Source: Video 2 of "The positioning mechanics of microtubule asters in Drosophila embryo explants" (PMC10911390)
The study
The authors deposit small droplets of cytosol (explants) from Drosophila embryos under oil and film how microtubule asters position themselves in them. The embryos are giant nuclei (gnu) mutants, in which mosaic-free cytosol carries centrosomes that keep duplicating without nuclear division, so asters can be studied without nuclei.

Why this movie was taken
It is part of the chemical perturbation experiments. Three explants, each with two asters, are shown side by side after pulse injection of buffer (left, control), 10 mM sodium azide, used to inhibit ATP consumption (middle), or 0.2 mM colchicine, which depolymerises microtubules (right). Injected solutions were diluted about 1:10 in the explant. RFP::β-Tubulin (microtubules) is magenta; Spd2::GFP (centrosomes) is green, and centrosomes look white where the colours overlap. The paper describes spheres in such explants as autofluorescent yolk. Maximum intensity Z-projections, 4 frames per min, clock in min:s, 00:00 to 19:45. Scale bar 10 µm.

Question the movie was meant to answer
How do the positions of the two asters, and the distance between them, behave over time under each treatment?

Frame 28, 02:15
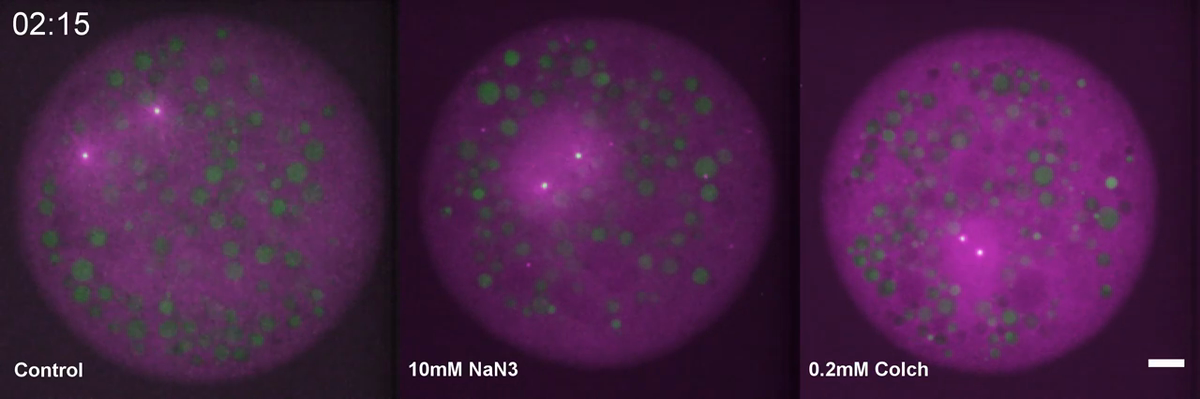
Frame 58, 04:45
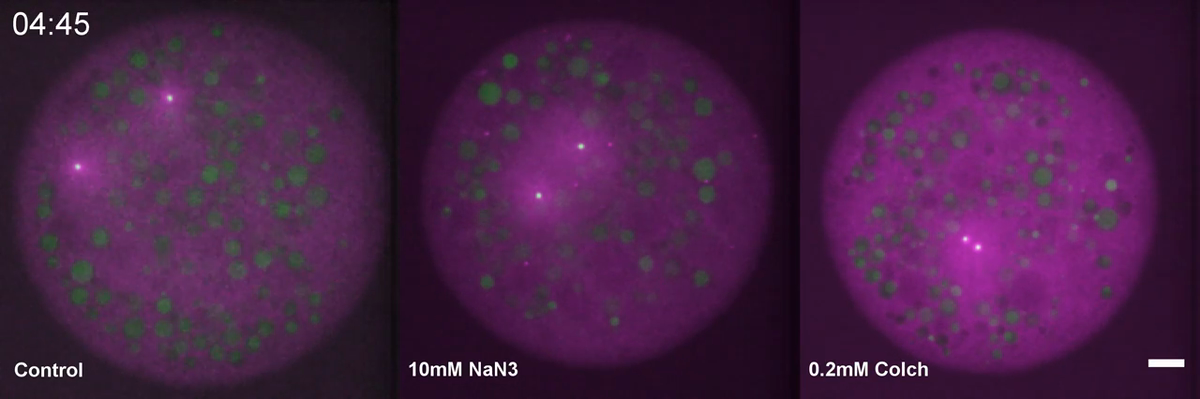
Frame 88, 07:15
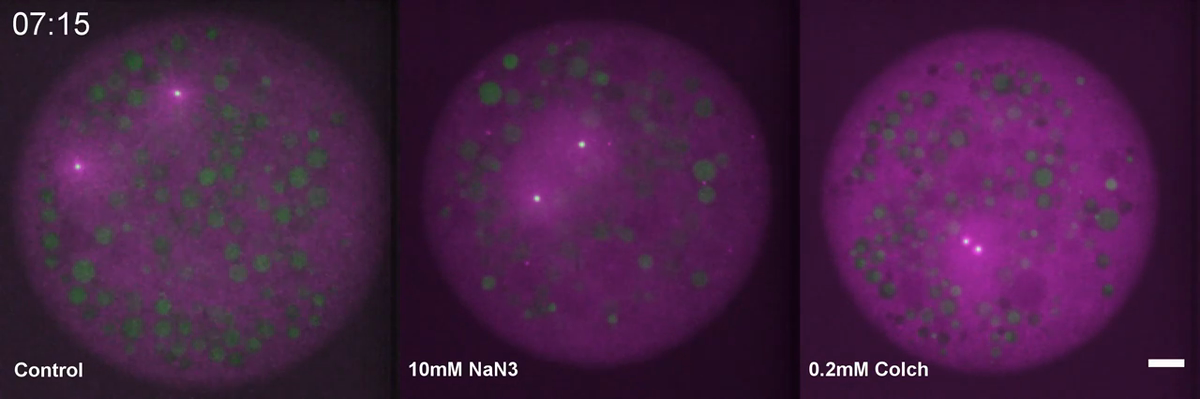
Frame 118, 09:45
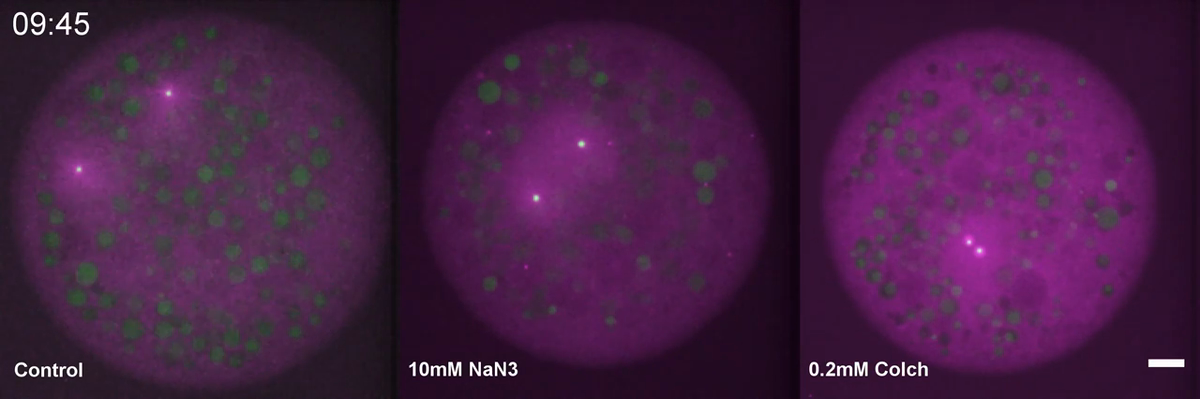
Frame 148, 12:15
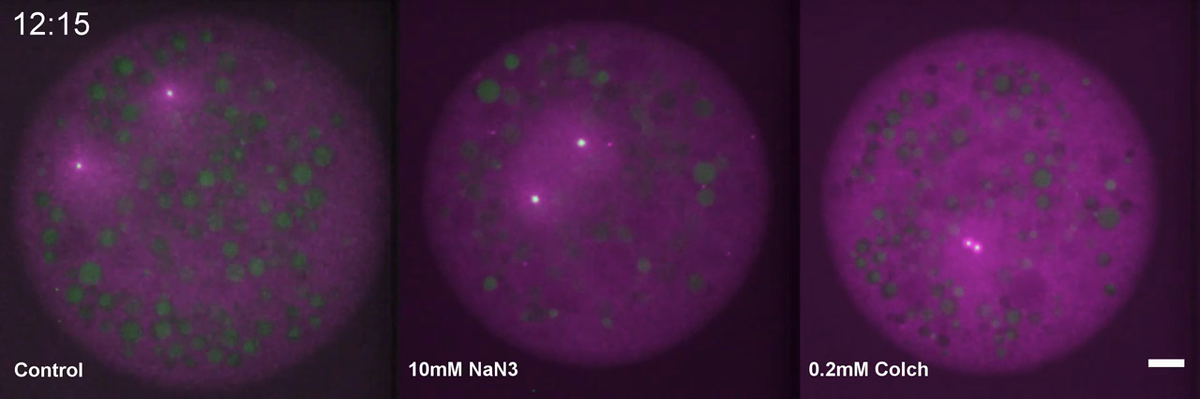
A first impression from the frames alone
A compact RFP::beta-Tubulin shell builds up around centrosomes in colchicine while the wider haze fades. Seen: at 02:15 each centrosome has only a thin tubulin rim. The rim is thicker by about 07:15, and from about 14:45 the rims of the two centrosomes nearly merge and stand out strongly, although the general RFP signal declines. Known: colchicine blocks polymerisation, and soluble tubulin can concentrate in pericentriolar material in other systems. Inference: the shell may be unpolymerised or colchicine-bound tubulin partitioning into the pericentriolar scaffold, or very short resistant microtubules. This would separate tubulin recruitment to a centrosome from aster formation, and would mean tubulin enrichment alone is a poor readout of surviving microtubules.

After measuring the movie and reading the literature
Tubulin patch brightens around centrosomes despite colchicine
In the two colchicine-treated fly extract droplets on film, a compact patch of labelled tubulin about 2 micrometres in radius became more prominent around all three centrosomes over 15 to 20 minutes, but whether it is loose tubulin, short microtubules or crowding is untested.

The tests that would identify this material (a polymer marker, FRAP, an inert RFP, a TACC label) are absent from these films. What follows is a confirmed observation with an untested cause.

Colchicine removes the fly asters within about two minutes of Video 2. Around each Spd2 spot a compact patch of RFP::beta-tubulin then becomes more prominent until the end. Relative to its surroundings the tubulin step rises from 0.17 to 0.38 and from 0.12 to 0.50 at the two centrosomes, and from 0.22 to 0.43 at the single centrosome of the other colchicine explant, in Video 3: 3 of 3 centrosomes, 2 of 2 explants. Of eight untreated or buffer centrosomes in four movies, six are flat or falling; two, in the short Video 4, rise slightly (0.33 to 0.39, 0.32 to 0.37).

Several measurements limit the claim. The patch ends no brighter, relatively, than the inner zone of a normal aster, so the trend is the distinctive part. In two of three the inner level itself did not rise; the absolute step still grew 1.6- to 2.9-fold while the surround faded. The edge is sharper than in every untreated aster in two of three; the third overlaps them. Flattening of the profile is absent in one of three and occurs in untreated Video 1. The size of about 2 µm comes from a restricted search window. A weaker green step rises too (-10 to 9, 6 to 18, 7 to 13), mostly through a fading surround, so some bleed-through is possible although Spd2 peaks do not grow in Video 2. Both azide centrosomes also brighten, together with widening Spd2. The first reader's 'fading haze' after 2:15 is whole-drop dimming, and the shell is a filled patch.

My best guess is tubulin held in pericentriolar material after the aster is lost, about 50%. Short colchicine-resistant microtubules are the main rival. The nearest paper opened, PMC11804907, shows a smooth TACC domain beyond Cnn in colchicine-injected fly embryos, enriched in Msps; that tubulin sits in that domain is inference. What is left as new is the tubulin itself and its slow rise. PMC10497398 reports the opposite in larval brain after cold treatment, while enrichment is accepted in C. elegans.

The source paper's figure for this experiment, Fig. 4, plots positions only; the passages read, Fig. 1 supplement 1 and the checklist do not mention the residual tubulin. With three centrosomes, compressed projections and unknown display settings, this is a modest lead worth an EB1 and inert-RFP test.

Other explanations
1. Very short colchicine-resistant microtubules (about 25%). For: dilution of the drug about 1:10; Msps-dependent nucleation exists in flies. Against: the wide aster collapses within ~2 min and the edge is sharp in 2 of 3. Not excluded.
2. Crowding or volume exclusion that would brighten any soluble protein (about 10%). For: free NeonGreen is slightly enriched in the TACC region. Against: late step is 38-50% over surroundings already largely free of yolk. No inert RFP to test it.
3. Bleed-through or compression of Spd2::GFP into red (about 7%). For: GFP step rises in 3 of 3; in azide red and green rise together by similar amounts. Against: Spd2 peak in Video 2 colchicine is flat or falling (178 to 168, 204 to 189) and green near 5-7 px changes little while red stays high there.
4. A constant body unmasked by bleaching of the surround (about 8%). For: the level at 1.5 µm did not rise in 2 of 3. Against: absolute step rose x1.6-2.9 despite bleaching.
5. Ageing or injection independent of the drug. Against: buffer explant falls. For: azide 2 of 2 rise, though with widening Spd2 (half-width up to about 3.7 px) and a peaked red profile, which suggests PCM growth there.

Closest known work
Nearest opened: PMC11804907 (passages read). Colchicine-injected Drosophila embryos; smooth TACC domain beyond Cnn, shared by abutted centrosomes, enriching Msps and other proteins. Same: species, drug, general shape. Left as new: alpha/beta-tubulin itself around the centrosome and its rise over 15-20 min, in gnu explants; no tubulin enrichment is given in the passages read.

PMC10497398 (passages read): Drosophila larval brain; alpha/beta-tubulin does not concentrate at centrosomes after cold depolymerisation, unlike C. elegans. Opposite result; tissue and method differ.

Baumgart et al. 2019, PMC6891098 (tried, not in the open collection): title states soluble tubulin enriched at mitotic centrosomes; cited for C. elegans in a check.

Woodruff et al. 2017 (not opened; cited): condensates concentrating tubulin.

Source PMC10911390: same films, positions only.

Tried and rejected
A first peak-picking tracker jumped to yolk and was replaced by seeded tracking. Dropped after re-checking: 'flat top' as a general feature (2 of 3, and seen in untreated Video 1); a fixed 2 µm radius as evidence (search window limited to 1.5-3.6 µm, untreated overlap); 'absolute step doubles or more' (true of 1 of 3); full exclusion of bleed-through. Rejected: a literal hollow shell; late haze loss as biology (follows whole-drop fading). Saturation is confined to the first minute or so and partner overlap does not apply to Video 3. A check ran out of memory after the main movie and was completed in a check.

